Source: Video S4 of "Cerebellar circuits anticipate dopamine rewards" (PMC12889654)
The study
The authors train head-fixed mice to push a robotic handle for a delayed reward, either stimulation delivered directly into the brain or water, and image two cerebellar inputs, granule cells and climbing fibers, through a cranial window over lobule VI of the right vermis.

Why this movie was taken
It is an example of the imaging used for climbing fibers. Transgenic mice (PCP2-Cre x GCaMP8m) express the calcium sensor GCaMP8m in Purkinje cells (grey, brighter when calcium rises). Calcium spikes in the Purkinje dendrites are used as a report of climbing fiber input. Single panel, two-photon microscopy with 920 nm excitation, 512 x 512 pixels. The study imaged at 30 frames per second, but the playback speed and any frame averaging of this file are not stated. There is no clock, scale bar or event label. It is not stated whether the mouse is doing the task here, or which reward it receives.

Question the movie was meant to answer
What does calcium activity in Purkinje dendrites look like in this preparation, and how does it vary across the field and over time?

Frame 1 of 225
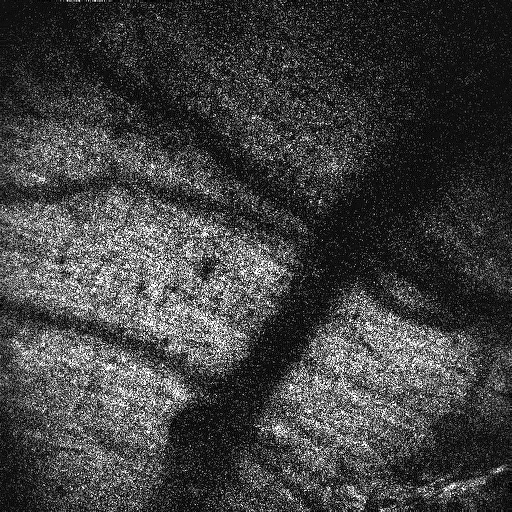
Purkinje cells fill this field with their dendrites, which express GCaMP8m in the molecular layer of lobule VI. Each cell spreads a flat, fan-shaped tree in the parasagittal plane, so a window looking down from the surface catches the trees nearly edge-on, as narrow parallel strips. From other work, each adult Purkinje cell is normally driven by one climbing fiber from the inferior olive. Its discharge opens voltage-gated calcium channels through much of the tree, and at rest these events come about once per second (0.85 per second in lobule IV/V climbing fibers, PMC7581426). Olivary neurons are electrically coupled and project to parasagittal zones, so neighbouring dendrites often fire together, less so with mediolateral distance (PMC3411825). The movie can therefore show whether climbing fiber input arrives at single dendrites, in bands or across the field, though no task event can be tied to it here.

At this moment the dendrites form a grainy sheet with only faint oblique striations, clearest beyond the broad dark trunk, which crosses the strips almost at right angles. No strip stands out as an unmistakable calcium spike, but one noisy frame cannot tell resting calcium from an event already under way. The dark branching bands are probably surface blood vessels shadowing the tissue, so darkness there does not mean silent cells. The small dark holes may be unlabelled interneuron somata or capillaries.

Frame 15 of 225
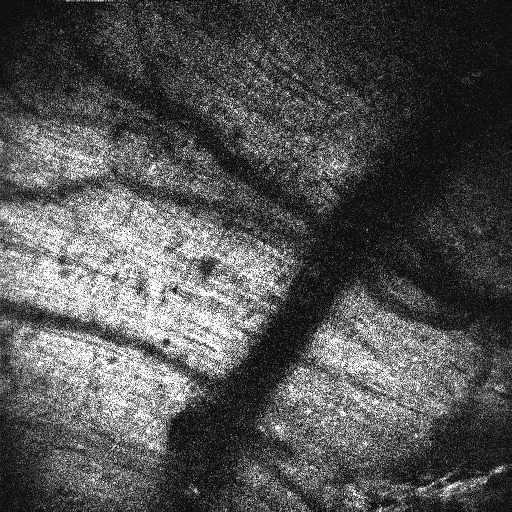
Many Purkinje dendrites have raised their calcium within two frames, most likely because climbing fibers from the inferior olive fired as a large group, but not all at once. GCaMP8m signal was already raised at the start and fell to its lowest level by frames 4 to 8, so the first frame caught an event rather than rest. A narrow bundle near the trunk vessel and a patch beyond it then lit up separately, and at frame 12 the main sheet on the near side of the trunk rose alone. At frame 14 the strips beyond the trunk and the dendrites across the uppermost side vessel jumped by about half. By now the main sheet and the trees above the upper side vessel are at their peak, while the strips beyond the trunk are already fading.

Their weaker signal at this frame therefore reflects an earlier peak, not weaker recruitment. In other work, coupling between olivary neurons synchronises neighbouring dendrites; here that cause, and the one-frame delay between groups, can only be guessed at.

Tissue movement or a gain change is unlikely, since holes and vessels stay in place and the fibrous strands at the field's edge brighten only slowly, without a jump at the volley. Nothing here links this event to movement or reward.

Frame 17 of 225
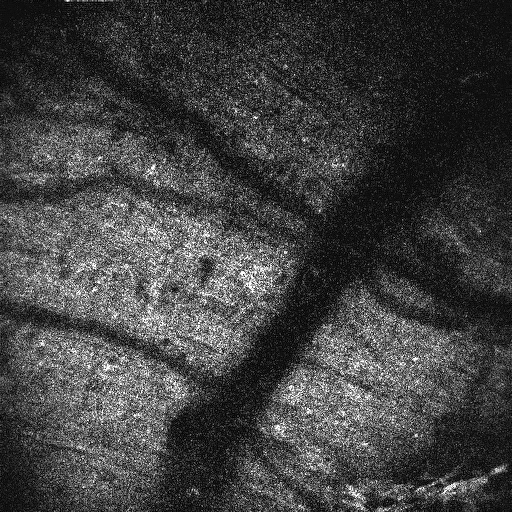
The Purkinje dendrites are now clearing the calcium from their shared event, and no new group discharge of climbing fibers replaces it. GCaMP8m signal falls in both successive frames, most steeply in the main sheet and in the trees above the upper side vessel, which had only just peaked. Beyond the trunk vessel it also falls, but by less, because those strips peaked a frame earlier and had lost much of their calcium signal already. The striations fade into a grainy sheet as active strips lose their contrast with their neighbours. The fibrous strands at the field's edge stay bright, which argues against a focus or gain change.

From other work, calcium entry ends soon after the climbing fiber burst, then buffers such as calbindin and parvalbumin bind calcium while pumps remove it. The fading also includes the sensor's own unbinding, so it is not a direct measure of clearance.

One faint strip beyond the trunk looks slightly brighter, perhaps a separate input, but it is close to the noise.

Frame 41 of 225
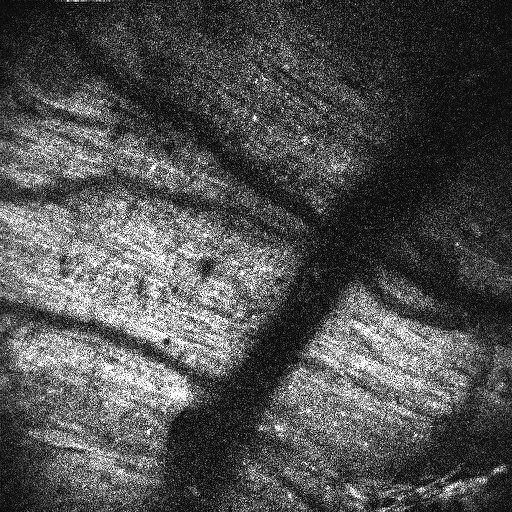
The climbing fibers now drive the Purkinje dendrites in repeated volleys, and the cells recruited differ from one volley to the next. GCaMP8m signal rises and falls twice before the present rise, near frames 22 and 32, and the present one is the strongest of the three. The patch where the lower side vessel meets the trunk joins in all three and most strongly now. Dendrites beyond the trunk brighten in strips each time, and in this volley they lead: they and parts of the sheet below the lower side vessel rise one frame before the main sheet reaches its peak.

The dendrites above the upper side vessel form two groups. Those far from the trunk now brighten strongly with the main sheet. Those nearer the trunk, in a narrow band that continues past the largest hole, flared by themselves at frame 27 while the sheet was dim, and take only a small part now. They may be fed by other olivary neurons than their neighbours.

The fibrous strands stay similar, which argues against a gain change. With the playback rate unknown, I cannot give a firing frequency or link these volleys to behaviour.

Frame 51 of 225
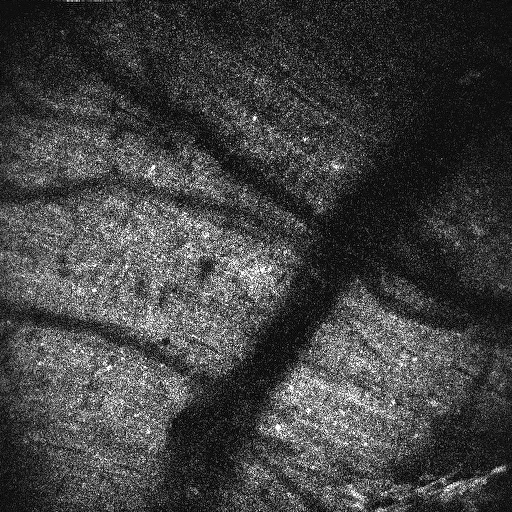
The climbing fibers send two more volleys before the Purkinje dendrites settle into a dim, grainy state. GCaMP8m signal falls from the broad third event, rises again at frames 46 and 47, dips, and rebounds at frames 49 and 50, almost as high in the main sheet as before. Then it drops within a single frame.

The first of these volleys recruits the main sheet, the strips beyond the trunk nearest its side vessel and the dendrites across the uppermost side vessel together, and the part below the lower side vessel peaks one frame later. The rebound favours the main sheet and the junction of the lower side vessel with the trunk, with trees between the upper and uppermost side vessels brightening as the sheet starts to fade. Membership and order thus change from volley to volley, perhaps because coupling among olivary neurons, or their shared input, shifts.

By now most strips have lost contrast, and the field is close to the quietest level of this interval. The vessels and holes stay in place through the last drop, so it is best read as calcium leaving the dendrites rather than as movement or defocus.

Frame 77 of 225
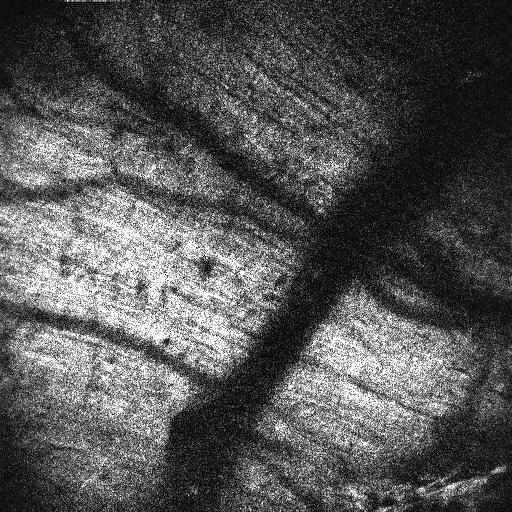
The climbing fibers now drive a strong shared volley after a stretch of partial ones. GCaMP8m signal was first raised in the main sheet and in strips beyond the trunk vessel over frames 55 to 59 and fell back within about a frame. Smaller volleys followed, one in part of the main sheet at frame 66 and a banded one at frame 70 that also reached the trees above the upper side vessel and across the uppermost one. The present rise builds over about four frames, with most of it in the last two.

Recruitment is wide but graded. The main sheet, the trees above the upper side vessel far from the trunk, the strips beyond the trunk and the dendrites across the uppermost side vessel all brighten strongly. Dendrites well below the lower side vessel gain less, and so does the narrow band between the largest hole and the trunk. A large olivary group probably fired nearly together.

From about frame 66 a thin line pair beyond the trunk also brightened for ten frames while small fixed bright dots dimmed, and both reversed at this volley. That points to a slight change of focal depth that reverses as the volley arrives, perhaps with a body movement.

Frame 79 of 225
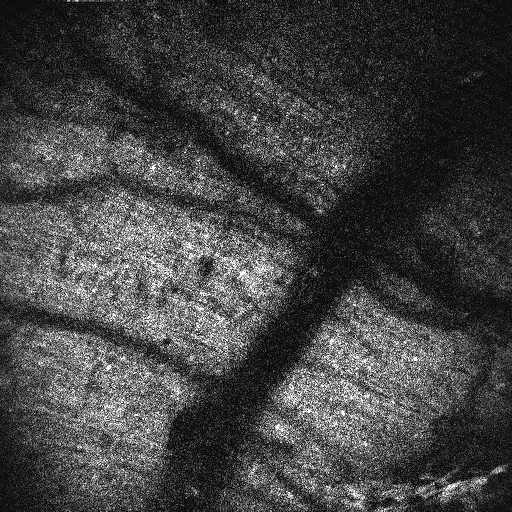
The Purkinje dendrites are already losing the calcium signal from the shared volley, and no second group discharge of climbing fibers sustains it. GCaMP8m signal drops most in the first frame and then more gently, so that most of the rise is gone after two frames. The fall is nearly as deep beyond the trunk vessel as in the main sheet, and equally clear above the upper side vessel far from the trunk and across the uppermost one. Dendrites below the lower side vessel, which had been recruited less, lose less. This is probably the end of calcium entry followed by buffering, extrusion and sensor unbinding, acting on whichever trees took part.

The fibrous strands stay bright, so lost gain is unlikely. The small bright dots that regained contrast at the volley keep it while the dendrites dim, so the focal plane has not moved away again and the fall is a calcium signal. The sheet remains slightly above its quiet level, with a faint banded texture that may be scattered later inputs.

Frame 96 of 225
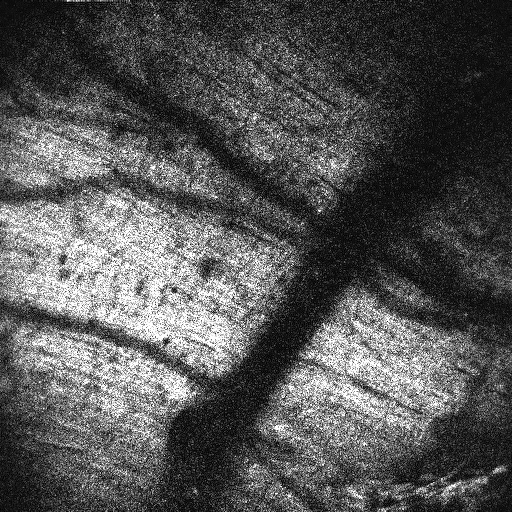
The climbing fibers have fired another strong shared volley, driving the Purkinje dendrites to the brightest state of this interval. Smaller, more selective volleys came first. GCaMP8m signal rose in strips far along the other side of the trunk at frame 80, in the main sheet at frame 82, in its part nearest the lower side vessel at frame 87, and in a broader piece of the sheet at frame 91. By three frames before now the sheet is dim and even, and it then rises steeply, almost all of it within the last frame.

Recruitment is wide. The main sheet, the trees above the upper side vessel far from the trunk, the strips beyond the trunk and the dendrites across the uppermost side vessel, which gain about 40%, brighten together. Below the lower side vessel the rise is concentrated near that vessel and the far part hardly responds. The narrow band between the largest hole and the trunk also gains little. This pattern argues against a gain change and fits a large but not complete group of co-firing olivary neurons, though coupling is inferred.

The thin line pair beyond the trunk, faintly bright just before, disappears at the peak while small bright dots begin to sharpen. A slight focal shift thus accompanies the volley.

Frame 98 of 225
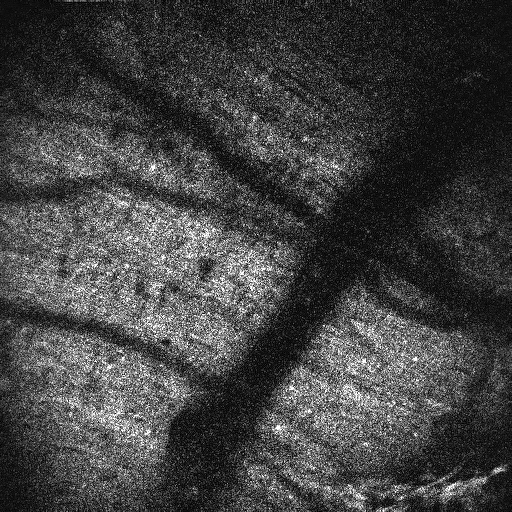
The Purkinje dendrites are already shedding the calcium signal from the strong shared volley, and climbing fibers do not renew it across the group. GCaMP8m signal falls in both successive frames, steeply and then more gently. It drops in every group that took part: the main sheet, the patch where the lower side vessel meets the trunk, the trees above the upper side vessel far from the trunk, the strips beyond the trunk, and the dendrites across the uppermost side vessel.

The dendrites well below the lower side vessel, which had hardly joined, change little, and the narrow band between the largest hole and the trunk holds its small gain for a frame before losing it. The field therefore becomes more even. This is expected if recruited trees have a calcium load to buffer and extrude while the others do not, with sensor unbinding shaping the fall.

The fibrous strands stay bright, and the small bright dots that sharpened at the volley remain sharp, so neither lost gain nor a focal shift explains the dimming. By now the main sheet is back within the range of its quiet state before the volley.

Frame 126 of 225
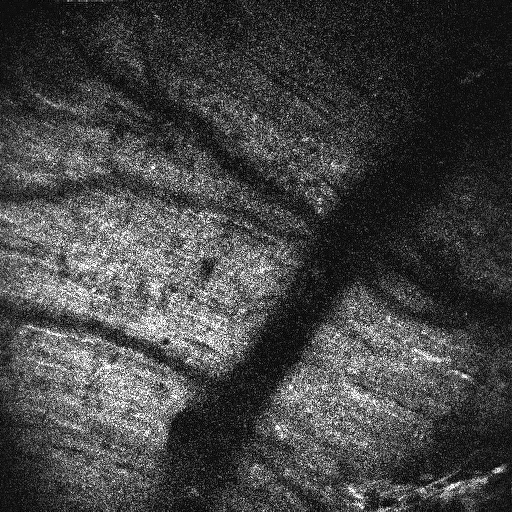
The climbing fibers keep sending volleys, and the group of Purkinje dendrites they favour shifts from one to the next. GCaMP8m signal first rises on both sides of the trunk vessel at frame 100. The main sheet then rises alone at frames 102 and 103, while strips beyond the trunk gain little. At frames 108 and 109 those strips become the brightest, and the dendrites across the uppermost side vessel, on the near side of the trunk, brighten with them while the main sheet stays dim. Both groups fire at frame 110. The main sheet and the patch where the lower side vessel meets the trunk brighten together around frame 116, and the main sheet again at frame 121. By now only a few strips and that patch are weakly active.

The division is therefore not simply between the two sides of the trunk: the far strips and the trees across the uppermost vessel act as one group, the main sheet as another. Separate but loosely linked olivary groups would explain this.

From frame 120 thin bright lines build up beyond the trunk, above the upper side vessel and below the lower one, while small fixed bright dots dim. A slow shift of the focal plane that exposes other structures is the likeliest cause; the sheet's calcium level does not follow it.

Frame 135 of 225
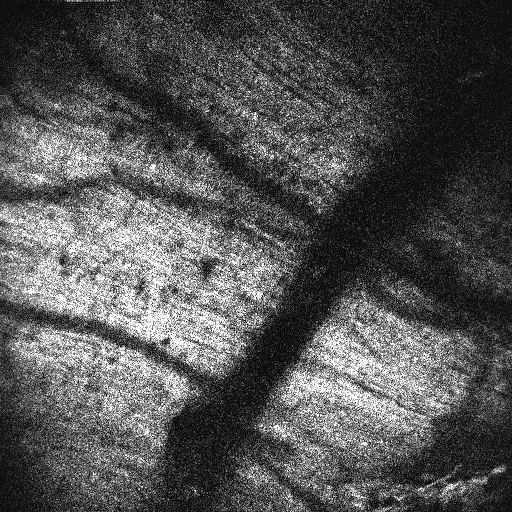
The climbing fibers now drive another broad volley, as wide as the earlier ones at frames 77 and 96, after a long quiet stretch in which only scattered strips of Purkinje dendrites were active. GCaMP8m signal starts to recover in the main sheet and then rises steeply over the last two frames across the main sheet, the trees above the upper side vessel, the strips beyond the trunk vessel and the dendrites across the uppermost side vessel. The main sheet reaches nearly its full height in the first of these frames, and the strips farther along the trunk and the trees above the upper side vessel gain most in the second. Dendrites well below the lower side vessel and the narrow band between the largest hole and the trunk respond least, as in the earlier broad volleys. Probably a large olivary group fired within two frames, though coupling cannot be tested here.

The thin line pair beyond the trunk stays bright while the sheet is dim, then vanishes as the volley arrives, and small fixed bright dots regain contrast. This favours a shift of focal depth over a calcium drop in those lines. The animal may have moved as the volley occurred, but no movement is recorded here.

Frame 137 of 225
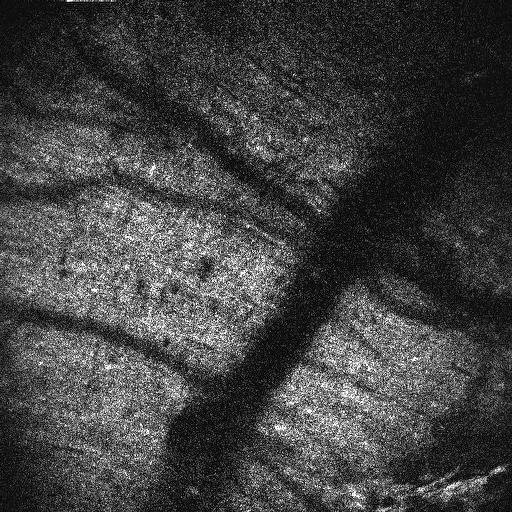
The Purkinje dendrites are already losing the calcium signal from the broad volley, and the climbing fibers do not renew it across the group. GCaMP8m signal drops steeply in the first frame and more gently in the next, and the main sheet is then close to its quiet level. The fall is deepest in the trees above the upper side vessel, the main sheet and the strips beyond the trunk vessel. It is also clear across the uppermost side vessel and below the lower side vessel near that vessel, since both had joined. Dendrites well below the lower vessel, which responded least, lose least. As after earlier volleys, loss scales with recruitment, as expected when calcium entry has ended and buffers, pumps and sensor unbinding shape the decay.

Beyond the trunk, a few strips remain relatively bright, possibly through a later input. The edge strands stay bright and the vessels stay in place. The small bright dots that sharpened at the volley keep their contrast while the sheet goes dark, so the focal shift lasts much longer than the calcium transient and cannot be the cause of its fall.

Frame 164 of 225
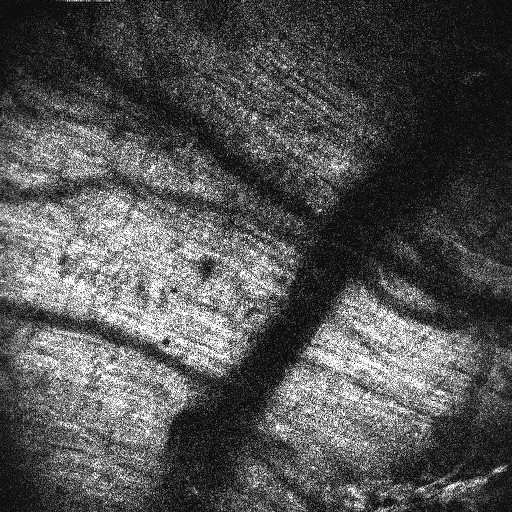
The climbing fibers send a series of volleys, and the Purkinje dendrites end this interval in another broad calcium rise. GCaMP8m signal jumps across much of the field at frame 139, soon after the previous volley. At frame 141 the strips beyond the trunk vessel and the dendrites across the uppermost side vessel fire again without the main sheet, and at frame 144 only strips farther along the trunk do. After a quiet spell the main sheet leads a moderate volley at frame 155, which the far strips join. The main sheet then fires alone at frame 161. In the present rise the far strips start at frame 163 and all groups peak together one frame later, so the last five frames hold two inputs rather than one slow rise.

Recruitment is wide. Beyond the trunk, the strips nearer its side vessel are brightest, and the dendrites across the uppermost side vessel gain nearly 40%. Below the lower side vessel the gain is smaller. Neighbouring trees probably share olivary drive, but its reach changes with each volley.

The thin line pair beyond the trunk brightens gradually from about frame 153 and is gone at the peak, while small bright dots do the reverse. As before, a slight focal shift reverses when the broad volley arrives.

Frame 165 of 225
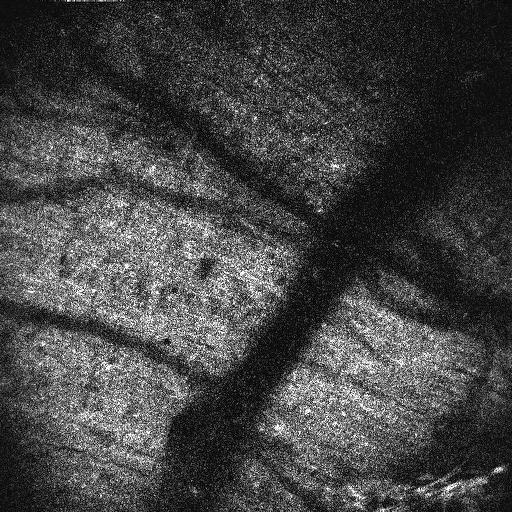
The Purkinje dendrites begin losing the calcium signal from the broad volley at once, with no sign of fresh climbing fiber input across the group. In this single frame GCaMP8m signal falls most in the strips beyond the trunk vessel near its side vessel and in the main sheet, and strongly too across the uppermost side vessel. Dendrites farther along the trunk and well below the lower side vessel, which had been less active, lose less, so the banding flattens. As after earlier volleys, this fits calcium entry ending in the recruited trees, followed by buffering, extrusion and sensor unbinding.

The fall removes most of the rise within one frame. That leaves little room for prolonged input after the peak, and it suggests that each frame of this file spans a fair part of the calcium transient. The edge strands stay bright, the vessels and holes do not move, and the small bright dots that sharpened at the volley remain sharp, so the drop is not a loss of gain or focus. The main sheet is now only slightly above its quiet level.

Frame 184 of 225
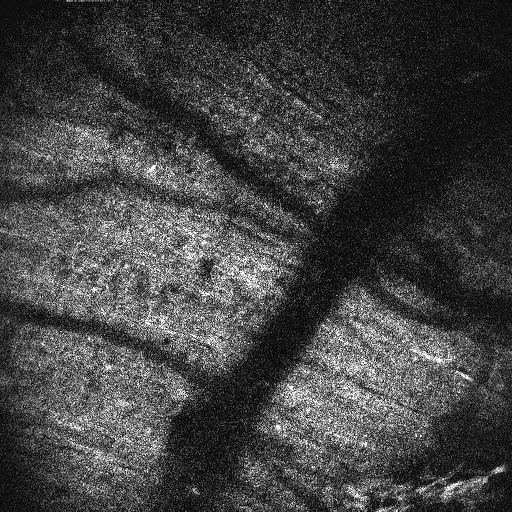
The climbing fibers act more locally in this interval, and at frame 175 they drive one narrow group of neighbouring Purkinje dendrites without the rest. GCaMP8m signal first rises again in the main sheet and below the lower side vessel at frames 166 and 167, then fades. The trees in a band between the upper side vessel, the largest hole and the trunk then flare for a single frame while dendrites below the lower side vessel stay dim. Two frames later a wider but still partial volley lights the part of the main sheet and the trees above the upper side vessel far from the trunk, with some strips beyond it. By now the sheet is dim again. A few olivary neurons, perhaps coupled, probably fired together to cause the flare, which involves the same band that flared alone at frame 27.

The line pair beyond the trunk behaves differently. It strengthens from about frame 170 and is bright for the last frames, with thin lines below the lower side vessel and across the upper one. Small fixed bright dots dim over the same frames. This shared, slow course supports a focal drift that exposes other structures; the quiet sheet's level does not track it, so the dimness of the sheet is low calcium.

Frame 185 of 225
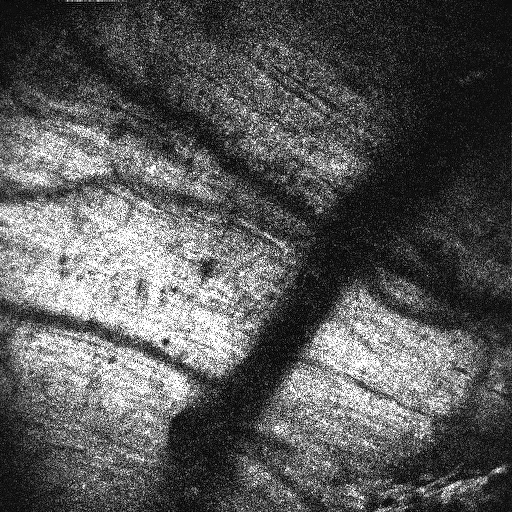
The climbing fibers switch to a broad volley, and many Purkinje dendrites raise calcium within a single frame. GCaMP8m signal jumps in the main sheet, by about 60% in the trees above the upper side vessel far from the trunk, and by more than 40% both in the strips beyond the trunk near its side vessel and in the dendrites across the uppermost side vessel. Olivary cells probably fired nearly together.

The volley is not uniform. Trees in the band between the largest hole and the trunk, which flared alone at frame 175, gain little. The same band also gained little in the broad volleys at frames 77, 96 and 164, without such a flare just before, so it more likely belongs to another olivary group than to one left refractory. Below the lower side vessel, dendrites near it join strongly and those well below do not respond.

The line pair beyond the trunk and the thin lines below the lower vessel vanish, and small bright dots regain contrast, so the focal plane shifts back in the same frame. The very uneven gain argues that the jump itself is calcium. Body movement could both shift the tissue and accompany the volley, but this movie cannot test that.

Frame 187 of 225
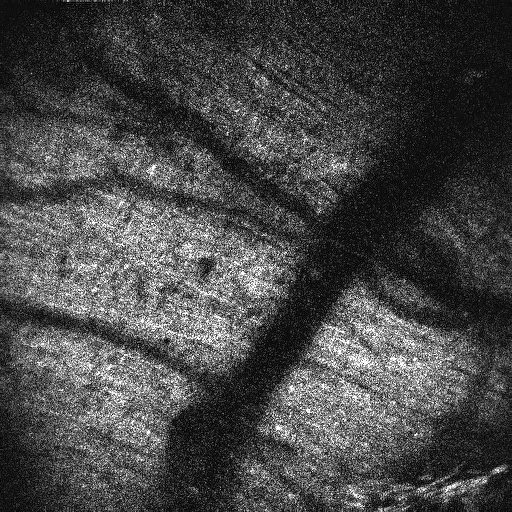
The Purkinje dendrites are already losing the calcium signal from the abrupt broad volley, while a few groups appear to receive climbing fiber input slightly later. GCaMP8m signal drops steeply in the first frame and more gently in the next, most in the trees above the upper side vessel far from the trunk and in the main sheet. Those trees had been brightest, so loss again scales with recruitment, as expected when calcium entry stops and buffering, extrusion and sensor unbinding take over.

Trees between the largest hole and the trunk instead brighten somewhat in the first frame, then dim. They had gained little in the volley, so a later and separate olivary discharge is likely. Beyond the trunk, strips farther along hold their signal for a frame and then fade, while those nearer its side vessel fall and then stay level, as do the dendrites across the uppermost side vessel. A small second input to these last two groups, which brighten together in earlier volleys as well, would explain this.

The edge strands stay bright and the small bright dots keep the contrast they regained at the volley, so lost gain and a focal shift are both unlikely causes of the dimming.

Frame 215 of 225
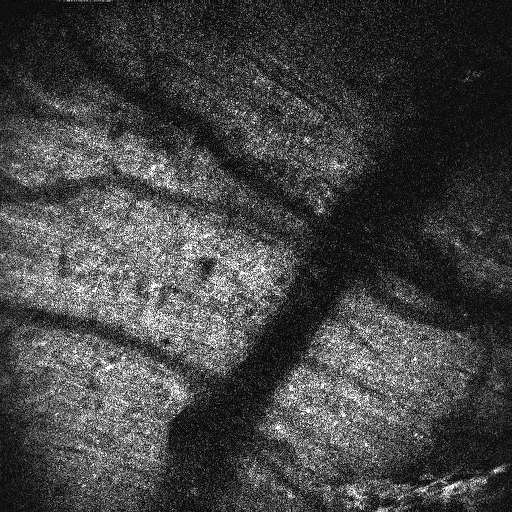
The climbing fibers drive different groups of Purkinje dendrites in turn rather than repeating the broad volley. GCaMP8m signal rises again in the main sheet at frame 188. At frame 192 a patch of strips farther along the other side of the trunk fires almost alone, so it received fresh input rather than clearing calcium slowly. Scattered narrow strips follow. At frames 204 and 208 to 209 the strips beyond the trunk become the brightest, and the dendrites across the uppermost side vessel, on the near side, rise with them, while the main sheet is only moderately active. At frame 213 the band between the upper side vessel, the largest hole and the trunk flares, as it did at frame 175, and one frame later the main sheet and dendrites near the lower side vessel brighten. By now all are fading.

The groups are thus not divided by the trunk itself. The far strips and the trees across the uppermost vessel act together, the main sheet follows its own course, and the band beside the largest hole a third. Separate olivary groups with changing shared input would produce this.

The line pair beyond the trunk returned from about frame 199 and vanished at frame 208 as small bright dots sharpened, another focal shift that reverses at a strong volley.

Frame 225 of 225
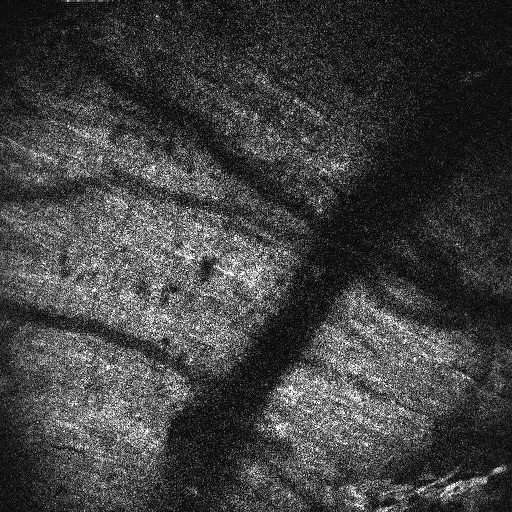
The climbing fibers send one last sequence of inputs, which favours the main sheet before the Purkinje dendrites return to a quiet state. GCaMP8m signal climbs from frame 217 and stays high to a peak at frame 221 in the main sheet and the trees above the upper side vessel far from the trunk, with dendrites below the lower side vessel joining less strongly. A plateau this long, when earlier volleys faded within one or two frames, probably needs repeated or staggered inputs. Beyond the trunk vessel the strips stay dim until frame 221, when a narrow group of them brightens, and the dendrites across the uppermost side vessel peak one frame later as the main sheet starts to fade. This again suggests separate olivary groups firing in succession.

The main sheet then dims over about three frames, with the band beside the largest hole fading last, as expected when calcium entry ends and buffering, extrusion and sensor unbinding follow. In the last frame a narrow strip passing the largest hole and thin strips above the upper side vessel stand out. The line pair beyond the trunk reappears at the same time and small bright dots are dimmer, so a focal shift probably exposes these lines; single active dendrites remain possible.

